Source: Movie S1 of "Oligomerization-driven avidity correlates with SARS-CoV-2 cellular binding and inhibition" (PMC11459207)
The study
The authors use mass photometry, a label-free single-molecule light-scattering method, to measure how the trimeric SARS-CoV-2 spike protein interacts with its dimeric receptor ACE2 and with antibodies, in solution and on lipid membranes.

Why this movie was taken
It is a solution measurement with purified proteins; there are no cells. Soluble Wuhan-Hu-1 spike and ACE2 were mixed at micromolar concentration, incubated about 10 min at room temperature, then rapidly diluted just before recording to 16.7 nM spike trimer and 100 nM ACE2 (as monomer). Proteins bind nonspecifically to a glass surface. There is no fluorescence: the single grey panel is a ratiometric image, showing change between successive averages of 5 frames, and the contrast of a binding event reports particle mass. Grey scale -0.01 (black) to +0.01 (white). Field of view 3.8 x 10.7 µm. Raw frames at 200 Hz, playback 30 Hz; the caption gives 30 s. The number at lower left appears to be a frame index, not a time; its exact relation to real time is unsure.

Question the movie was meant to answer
What do the individual particles landing on the glass from this mixture look like, and what range of contrast do they have?

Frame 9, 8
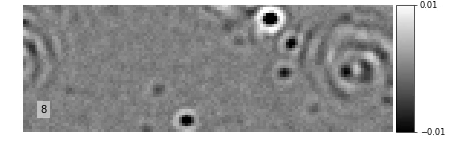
This is a purified two-protein system: the trimeric SARS-CoV-2 spike and its receptor ACE2, which is dimeric. Each spike carries three receptor-binding domains, known from structural work to switch between a hidden "down" and an accessible "up" state, and an ACE2 dimer offers two binding sites. One spike can therefore hold several receptors, and one ACE2 dimer could in principle bridge two spikes into larger oligomers. Complexes formed at micromolar concentration have just been diluted to nanomolar, so the measurement samples the assemblies that survive before they fully re-equilibrate. Proteins diffuse to the glass and stick; each landing adds scattered light in proportion to mass, so a heavier assembly gives a darker spot.

Particles of very different mass already appear to be landing together. A few weak spots are probably light species such as free ACE2, though a particle caught partway through the averaging window would also look weak. Several stronger landings, and two strongly haloed ones that reach the scale's floor, fit spike, spike–ACE2 complexes or larger oligomers; contrast alone cannot yet assign them. The broad ring patterns probably come from very large scatterers, perhaps aggregates, moving near the glass or out of focus.

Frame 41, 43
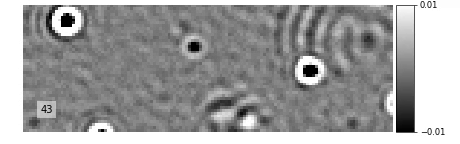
Fresh protein assemblies keep reaching the glass and sticking, and the spread in their mass stays wide: faint landings recur throughout, while by now one moderately strong particle and several strongly haloed, off-scale ones share the field. Most earlier spots are gone without implying unbinding, because a stationary protein cancels out of the ratio. The haloed particle seen at clock 8 intensified at the same spot by 15 and had vanished by 22; one new arrival likewise darkened between 36 and 43. My earlier contrast readings there were therefore not all peak values, and only the peak reports mass.

The largest scatterers behave differently. One entered from the left edge with shifting bright and dark lobes, as expected when a particle moves between averages. A compact, strongly ringed spot then appeared nearby at 36 and held its position while weakening, so that scatterer may have settled. The lobed object near the lower edge is probably another mobile aggregate. The brightest landings probably exceed a single spike–ACE2 complex, but saturation prevents assigning stoichiometry.

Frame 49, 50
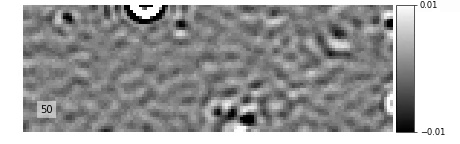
Landed proteins appear to stay stuck while the largest scatterers remain mobile. The moderately strong particle and the haloed particles inside the field at clock 43 have lost their full landing signals. None leaves the bright counterpart that desorption would produce, although a release between these frames could be missed. At the upper-left site, a small dark-and-bright pair remains, probably because that heavy particle still shifts slightly on the glass.

The lobed object at the lower edge keeps its place, but its pattern has rearranged and its light and dark lobes have partly swapped. This weakens my idea of a freely drifting aggregate: it may be loosely attached and rocking, or several scatterers close together. A very strong ringed scatterer has appeared at the top edge, probably an aggregate, since its signal is far off scale.

No clear new landing in the spike or spike–ACE2 range stands out. The rippled background could hide light species such as free ACE2, so their apparent absence says little about the mixture.

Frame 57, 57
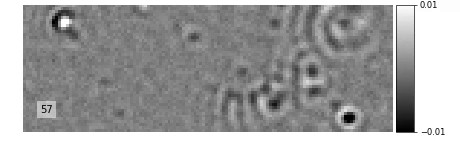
At least one heavy particle has now probably let go of the glass or shifted sharply. The upper-left particle, which left only a weak paired signal at clock 50, now gives a strong bright core with a dark surround, the inverse of a landing. A short dark tail beside it favours a small displacement over clean release, so my statement that landed material stays stuck does not hold for every particle.

Meanwhile a compact, haloed particle has landed near the lower-right edge. Its off-scale core suggests a large spike–ACE2 oligomer or an aggregate. With a quieter background, a few faint, round spots are visible again, compatible with light species such as ACE2 but not identifiable from one frame.

The lower lobed signal has weakened and now lies farther right, favouring mobile scatterers over one rocking aggregate. The top-edge scatterer has largely vanished, while broad rings at upper right probably mark another large object out of focus.

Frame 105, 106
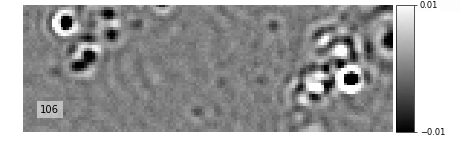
The assemblies show two kinds of contact with the glass, one lasting and one reversible. At the upper-left site the signal alternates between landing and its inverse: a symmetric bright core at clock 64, a dark haloed core at 71, bright again at 78, a bright–dark pair at 92, and a dark core once more at 106. I favoured a small displacement at 57, but this sequence fits repeated release and recapture better. The pair at 92 suggests a hop of about 0.4 µm, too far for a single protein tether, so this is probably an aggregate, though exchange of separate particles cannot be excluded. By contrast, the heavy particle that landed at lower left by 64 fades without an inverse signal, so it probably stayed bound.

Large scatterers increasingly crowd the right side; their shifting, strengthening rings suggest movement near the surface. A new off-scale particle has landed among them. Faint landings persist between these groups, so light species, possibly ACE2, still arrive, but overlapping signals there prevent mass assignment.

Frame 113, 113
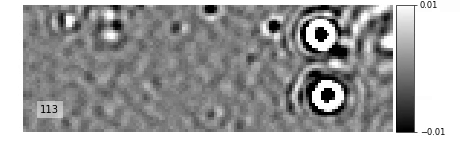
Several heavy scatterers now look settled rather than drifting. Where two lobed, shifting patterns crowded the right side at 106, two compact off-scale particles now show nearly complete concentric rings, as expected for scatterers coming to rest on the glass in focus. They lie roughly half a micrometre from the earlier lobes, so they are probably those same aggregates, although fresh arrivals are possible. The off-scale particle that had landed between them has lost its signal without an inverse at its own site, so it probably stayed bound.

Contact remains reversible elsewhere. At the right edge, a dark core has become bright. Near the upper-left particle, both dark neighbours have inverted, from almost the floor of the scale at 106 to nearly as strongly bright, which fits release of both; a fresh dark spot lies beside them, so one may have hopped rather than left. The upper-left particle itself is bright beside a dark rim, so it has probably shifted or partly let go. The elongated pair below it faded without an inverse, suggesting lasting attachment.

Between these groups, a faint landing at 106 has darkened at the same spot, so its weak contrast then did not prove a light protein. It was probably caught partway through averaging.

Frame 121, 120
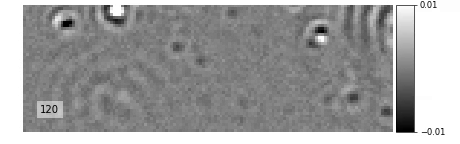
The two ringed aggregates on the right now behave as attached particles, supporting the settling proposed at clock 113. The lower one has lost its entire landing signal without an inverse, so it probably remains bound. The upper one leaves only a tight dark–bright pair straddling its former centre, as expected if it is still held but shifts or rocks slightly. Two compact landings between them and the upper-left group also faded without inverses, consistent with lasting adsorption.

Attachment remains looser at upper left. The particle's bright–dark pair has reversed direction, probably because it rocked or hopped back, while a strong bright core where its neighbour sat suggests release.

With fewer large scatterers disturbing the background, several compact landings of graded, on-scale contrast stand out in the centre and at lower right. They fit individual proteins or small complexes, but ACE2, spike and spike–ACE2 cannot be assigned without calibrated peak contrasts. Broad, faint rings at lower left probably mark another large object out of focus.

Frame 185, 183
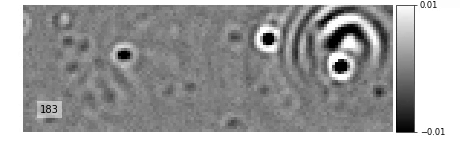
The mixture keeps delivering assemblies across the whole mass range, and the supply shows no obvious decline. Faint to moderate landings recur, including several loosely grouped at left. Two haloed particles landed right of centre at 176 and lost their signal by 183 without inverses, so they probably stayed bound. Three more off-scale cores appear at 183. These are probably large spike–ACE2 oligomers or aggregates, but saturation hides their mass.

The upper-right aggregate is held more loosely than I inferred at 120. Near its old site a dark core at 134 becomes bright by 155, then a weak pair and a dark spot again by 176, which fits repeated release and recapture or strong rocking. The upper-left particle keeps changing sign too: strongly bright at 141, strongly dark at 169, and only weakly bright by 183.

Beside the upper-right site, the ringed scatterer strengthens, fades by 162 and returns strongest at 183 with its light and dark arcs reversed. Probably one very large aggregate is moving up and down near the glass. The compact core at its edge is probably a separate landing.

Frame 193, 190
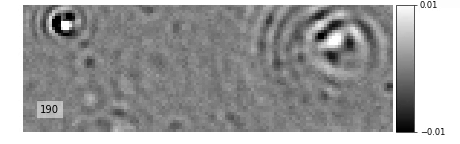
The three heaviest assemblies that landed at clock 183 probably stayed on the glass: all their off-scale cores are gone, and none left the bright inverse expected from release. That includes the core at the edge of the ringed scatterer, which supports it being a separate landing.

The large scatterer itself keeps moving. Its rings have weakened and its inner bright and dark lobes have roughly traded places, so sideways rocking or a small hop probably accompanies the up-and-down motion I proposed, although a second nearby object could contribute.

At upper left, where only a faint ring showed at 183, a very heavy particle now gives a tight, off-scale dark–bright pair with rings. This is probably the loosely held aggregate shifting strongly again, or a new one that moved as it touched down.

The loose group of weak landings at left has faded, while a few fresh faint spots appear there and along the lower edge. Lighter proteins or small complexes therefore still arrive, unassigned.

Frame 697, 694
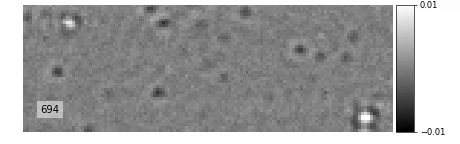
The mixture is still supplying assemblies over a wide mass range, with no sustained fall in arrivals. Landings vary from a few weak or moderate ones at clock 358 to roughly ten at 694, as expected for random diffusion to the glass. Heavy arrivals also fluctuate: five off-scale, haloed cores appear at 610, probably large spike–ACE2 oligomers or aggregates, but no such landing is present at 694.

The upper-left site keeps reversing through this whole stretch, often from nearly the floor to nearly the ceiling of the scale within a few frames: bright at 358, a dark–bright pair at 442, dark at 526, bright at 694. This long persistence at nearly one spot favours a single loosely held aggregate over the exchange of separate particles I left open earlier. A bright core at lower right suggests another heavy particle let go or shifted.

The huge ringed scatterer on the right slides to the right edge by about 267–295 and is gone by 358, so it drifted away rather than settling in view. The quieter background reveals compact landings, most of them well inside the scale and compatible with ACE2, but still unassigned.

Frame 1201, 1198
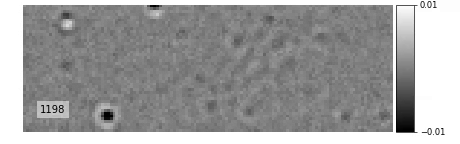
The mixture still delivers two broad classes of landing, with no lasting decline in arrivals over this stretch: frequent compact, on-scale ones, about ten at clock 1030, and occasional off-scale, haloed ones, two at 778 and one at lower left at 1198. ACE2 is in excess, so many lighter landings are probably free receptor. I leaned too far toward aggregates for the compact off-scale cores: with a published conversion from a similar instrument, about 2.35 × 10⁻⁵ contrast per kilodalton [PMC7515692], the scale ends near 425 kDa, so a single 550 kDa spike trimer [PMC9680610] should already saturate it.

The upper-left site continues its strong reversals, including a full dark core at 946, until about 1079. It then falls to weak pairs and partial cores, still present at 1198, so the particle has probably become more tightly held, or most of it has left. A fresh landing at each dark phase is unlikely, given so many alternations at one spot.

At almost the same time a very heavy scatterer reaches lower right: lobes at 1079 become an off-scale ringed core at 1086, and dark–bright pairs keep recurring there, so it too is loosely held. Paired signals at upper right at 778 and 862 suggest a third such particle. Ripples right of centre at 1198 probably mark a large scatterer out of focus.

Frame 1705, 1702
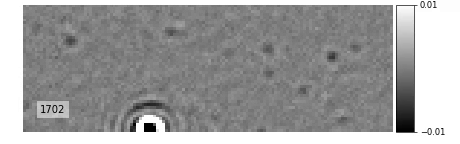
On-scale arrivals continue at an unchanged rate, roughly half a dozen or more sharing most fields, but off-scale ones are now fewer, about 6 per 100 frames against 9–10 between clocks 190 and 1198. The on-scale landings still do not grade into the heavy ones: besides faint spots near 0.002–0.003, a distinct group sits near 0.004–0.0055, then almost nothing until the floor. That twofold step fits ACE2 monomer and dimer, about 90 and 180 kDa [PMC10103161], since dimers partly dissociate at nanomolar concentration [PMC9680610], although averaging phase also feeds the faint group. The core at 1450, just short of the floor, is one of the few in the gap.

One very large scatterer shows its whole approach. Faint ripples right of centre at 1205 tighten into brighter rings from 1219, which move toward the lower edge by 1268 and end in a saturated core there at 1282; all trace is gone by 1289, so it probably stuck or left the field. Another saturates its halo at the lower edge at 1702, nearly 2 µm away, so it is probably separate.

The lower-right site keeps giving bright or paired signals, as at 1534 and 1618, where the heavy scatterer landed at 1086, so heavy material is moving there. The upper-left particle gives only partial lobes, strongest at 1618.

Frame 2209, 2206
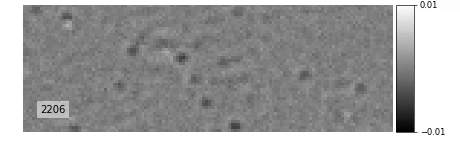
Binding to the glass remains random and unsaturated: landings thin to a few weak ones at clocks 2038 and 2122, then return to about ten or more at 2206, so the lull was not depletion of protein or free surface. Most arrivals lie within the scale, in the range I attributed to ACE2, which is in excess.

Heavier material keeps arriving at about the same pace as in the previous stretch, some seven off-scale landings per 100 frames. Several saturate even their halos, as at 1807 left of centre and at 1905 right of centre, and a much larger ringed one appears at the lower edge at 2122. The latter sits about 4 µm from the 1702 landing, so it is probably a separate aggregate. Other off-scale cores keep their halos within the scale, and these could be spike or spike–ACE2 complexes.

The upper-left particle is bright at 1786, weakly dark by 1954 and a small dark–bright pair at 2206. It never regains the full-scale reversals it showed before 1079, so it may be held more tightly, or a smaller particle may now occupy the site. The ripples and pale patch left of centre at 2206 probably mark a large out-of-focus scatterer, making nearby contrasts less reliable.

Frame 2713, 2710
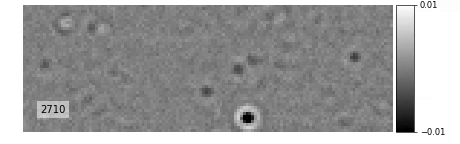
Proteins still reach the glass at an undiminished rate, and most arrivals are compact and on scale, with about nine at clock 2626 and none off scale. This fits ACE2, which at these concentrations should supply up to about three dimers per spike trimer, partly dissociated into monomers; spike itself should be too heavy for this range.

The heavy arrivals form at least two grades. Although their cores all saturate, the halo, about a fifth of the core in unsaturated landings, still reports strength. The particles at the upper centre at 2290 and at the lower edge at 2710 imply true contrasts near 0.020–0.025, roughly 0.7–1 MDa with the published conversion [PMC7515692]: the range of a spike trimer carrying one or two ACE2 dimers, though the calibration is borrowed. One at right at 2290 and another near the upper right at 2542 begin to saturate the halo itself, and two landing about 0.6 µm apart at 2500 send ripples across the field. These are at least about twice as heavy, so large oligomers or aggregates.

The upper-left site gives a modest bright core with a dark ring at 2710; movement continues there, but no more strongly than over the past 1,500 frames. The lower-right site also repeatedly turns bright until 2542, fitting the heavy particle still loosely held there.

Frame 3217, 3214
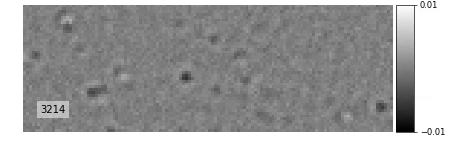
Mostly light or moderate proteins keep reaching the glass, with no lasting decline: about a dozen compact, on-scale landings share the field at clock 2962, then somewhat fewer at 3130 and 3214. This still fits excess ACE2. Heavy arrivals repeat the contrast I described at 2710, with an off-scale core and moderate halo at 2794 and a saturated halo at upper left at 2962. A particle caught partway through averaging would also show a weaker halo, so a single landing cannot be graded with certainty, but the two grades keep recurring. The huge scatterer at the right edge at 2794 is gone by 2878, so it probably passed near the surface.

A particle left of centre may be held loosely. One with a saturated halo lands there at 2990, and at 3046 two dark–bright pairs stack over about 1 µm, the upper one close to that landing. The upper-right and lower-right sites show no pair at that moment, so this is local movement, or closely spaced landings and releases, rather than a shift of the glass. It is largely gone by 3053, with only weak signals there later. The upper-left and lower-right sites still change sign, so loose attachment persists.

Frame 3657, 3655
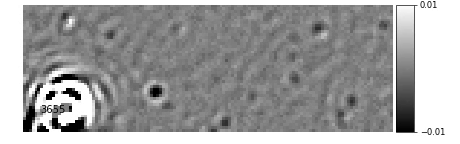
A very large object has reached the glass at lower left. Weak arcs enter at the left edge by clock 3585 and move along it, an off-scale pattern appears in the corner by 3641, and by 3655 it is lopsided, about 2 µm wide and sends ripples across much of the field. The pattern's width comes from interference rather than particle size, but its strength far exceeds the earlier protein-like landings, so this is probably a moving aggregate or contaminant. The arcs are probably its approach.

Meanwhile, proteins still arrive at varying rates, mostly on scale. Heavy landings include two with saturated halos at 3466, and an off-scale one at left at 3508 that faded without an inverse, so it probably stayed bound. The haloed landing left of centre at 3655, about 1 µm away, has a halo only half as strong. The two fit different spike-containing assemblies, the weaker perhaps a spike with one ACE2 dimer, but this rests on a borrowed calibration.

At 3655 the upper-left and upper-right sites show strong dark–bright pairs pointing nearly the same way. That is better explained by a small shift of the whole glass than by separate particles rocking. The pair left of centre has not clearly recurred. Ripples make weak contrasts at 3655 unreliable.

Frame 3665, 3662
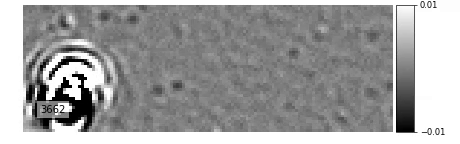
The very large object at lower left is still moving at or near the glass. A scatterer fixed in place would cancel out of the ratio, yet its pattern stays far off scale, and its mostly bright interior has become largely dark, with fuller, more concentric arcs above. This persistence favours a single aggregate or contaminant changing height or rocking as it settles. A second object cannot be excluded, and its mass cannot be read.

The haloed particle left of centre has lost its strong signal without an inverse, so it probably stayed bound. A weak dark spot at nearly the same place may be the end of that signal or a new protein, and a moderate landing has appeared about half a micrometre away.

At upper right, where a loosely held particle was seen earlier, the dark–bright pair has turned over, and the pair at upper left has turned over the same way. Sites about 7 µm apart changing together suggest that the whole glass has moved back slightly rather than that either particle let go. Away from the large object the ripples have eased, so the scattered faint landings, compatible with ACE2 or other light species, are more credible than at 3655.

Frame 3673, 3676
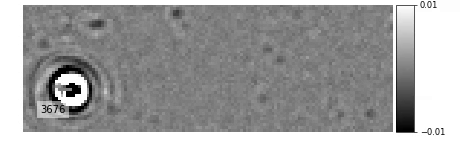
The very large object has probably come to rest on the glass. Its lopsided, broken pattern at clock 3662 becomes fuller rings by 3669, then one compact set of nearly complete rings around a dark core at 3676, as expected when a moving scatterer settles near focus. The outer rings also weaken. Its core is still clipped, so its mass is unreadable, and a last change in height is still possible.

The glass itself moves while this happens. At 3669 three separate sites, at upper left, upper right and lower right, show pairs with the dark side toward the same edge, the third common change of direction since 3655. They nearly vanish by 3676, as the object's rings become compact, so the disturbance and the arrival coincide; which caused the other is not shown. At earlier moments these sites did not move together, so their long-standing reversals still point to particles held loosely one by one.

The two spots left of centre faded without inverses, so those particles probably stayed bound. Fresh moderate landings at top centre and upper left, plus several faint ones, show that proteins still arrive. The elongated upper-left one may be two close neighbours.

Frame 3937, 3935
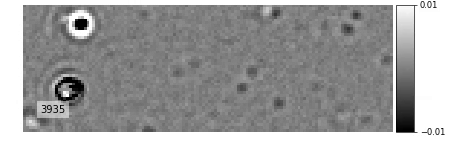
The very large object stays attached at lower left but is not fully at rest, so I must qualify my conclusion at clock 3676. Its broad landing rings soon collapse to a small patch at the same site, as expected once it is held. That patch then keeps rearranging, with its light and dark lobes trading places, so the object probably rocks or shifts on the glass. By 3935 a dark ring lies where the landing had a bright one, around a partly bright interior. This fits partial lift or tilt rather than escape. Its swings do not follow those of the other loose sites, which argues against a common drift of the glass.

Proteins still arrive, from a few at 3718 to about ten compact, on-scale landings at 3935. An off-scale particle landed near the top edge at 3802 and faded without an inverse, so it probably stayed bound. Two more follow at 3844, one with a partly saturated halo and one with a weaker halo in the range expected for spike–ACE2 complexes. Another, with a saturated halo, appears at 3935 about 0.4 µm from the unstable upper-left site; a fresh aggregate or recapture of the loose one are both possible.

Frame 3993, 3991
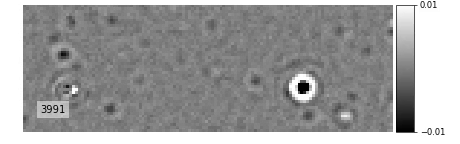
Heavy material is still reaching the glass, and one landing shows its approach. Left of centre, where nothing stood out at clock 3963, a stack of bright and dark lobes appears at 3977, and a fully ringed, off-scale core forms at its upper end by 3984, roughly 0.6 µm from the middle of the stack. This is probably an aggregate moving along or near the surface and then sticking, because its signal is gone by 3991 without an inverse. The off-scale particle at right at 3991 lies about 5 µm away, so it is probably a separate arrival. The 3935 landing at upper left also faded without an inverse and probably stayed bound, while the small reversing pair beside it suggests the loose particle persists.

Loose attachment also persists at lower right: a strong dark core at 3977 gives way to a bright spot at the same site by 3991. This is the place where a very heavy scatterer landed at 1086 and pairs have recurred since, so it is probably that particle being recaptured and released or shifting, rather than a new brief landing.

The very large object keeps rocking in place, with rearranging lobes but no clean escape. On-scale landings continue at a similar rate, mostly in the range expected for ACE2.

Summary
Trimeric spike and dimeric ACE2 were allowed to associate, then diluted so individual assemblies could land on glass. Each landing adds scattered light in proportion to mass and appears dark; a stationary particle then cancels out of the ratio. Large scatterers crowd the right side early, around 43–295. On-scale landings then arrive at a steady rate to the end, from a few to about a dozen per field, so neither protein nor free surface visibly ran out. Off-scale landings recur throughout but thin, from 9–10 per 100 frames at 190–1200 to 6–7 afterwards.

Most signals fade without a bright inverse, fitting lasting adsorption. A few heavy particles are held loosely. An upper-left site reverses at nearly full scale until 1079, then only weakly into the 3900s; a heavy scatterer that landed at lower right at 1086 also keeps shifting. A very large object enters at lower left by 3641, forms compact rings by 3676, then keeps rocking in place. During its arrival the whole glass briefly shifts.

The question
The movie answers this partly. Individual landings are compact, diffraction-limited dark spots, with bright halos around stronger ones. Their contrast is not continuous. Faint spots lie near -0.002 to -0.003, a distinct group near -0.004 to -0.0055, then almost nothing until cores clipped at -0.01. Clocks 1198, 2626 and 3991 show these classes; 8 and 113 show extreme cases with rings.

The clipped contrasts can be estimated from the halos. Many imply about -0.012 to -0.025, while a second set, with saturated halos, exceeds about -0.04. Using a published conversion from a similar instrument [PMC7515692], the -0.004 to -0.0055 group is near ACE2 dimer mass (about 180 kDa, [PMC10103161]), the faintest are possibly ACE2 monomer, and -0.012 to -0.025 spans a 550 kDa spike trimer [PMC9680610], alone or with one or two ACE2 dimers. This is an estimate: averaging phase lowers some values and no calibration is shown here. Binding itself is not demonstrated without spike-only and ACE2-only recordings.

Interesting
First, the upper-left site stays active at nearly one position (113, 1198, 3214), independently of the lower-right site except at 3655–3669. It could be one loosely tethered aggregate, or a surface patch that captures particles. I am fairly sure attachment there is imperfect, less sure it is one particle. Tracking it at full frame rate, or on passivated glass, would test this.

Second, the landings with saturated halos are too strong for one spike with a few receptors, if the borrowed calibration holds. They could include oligomers in which dimeric ACE2 bridges spikes, since two spikes on one ACE2 dimer is a favoured assembly in native mass spectrometry [PMC10103161], but contaminants are equally possible. My confidence is low. Calibrated histograms with spike alone, ACE2 alone and monomeric ACE2 would separate these.

Third, heavy landings fall by about a third while on-scale ones do not. Oligomers might dissociate after dilution, or heavy particles might settle or be removed first; spike losing ACE2 would not explain it, because spike alone should stay off scale. Most of the fall is before about 1250, so chance and early contamination also matter. Replicates, buffer blanks and mass distributions over time after dilution would tell.

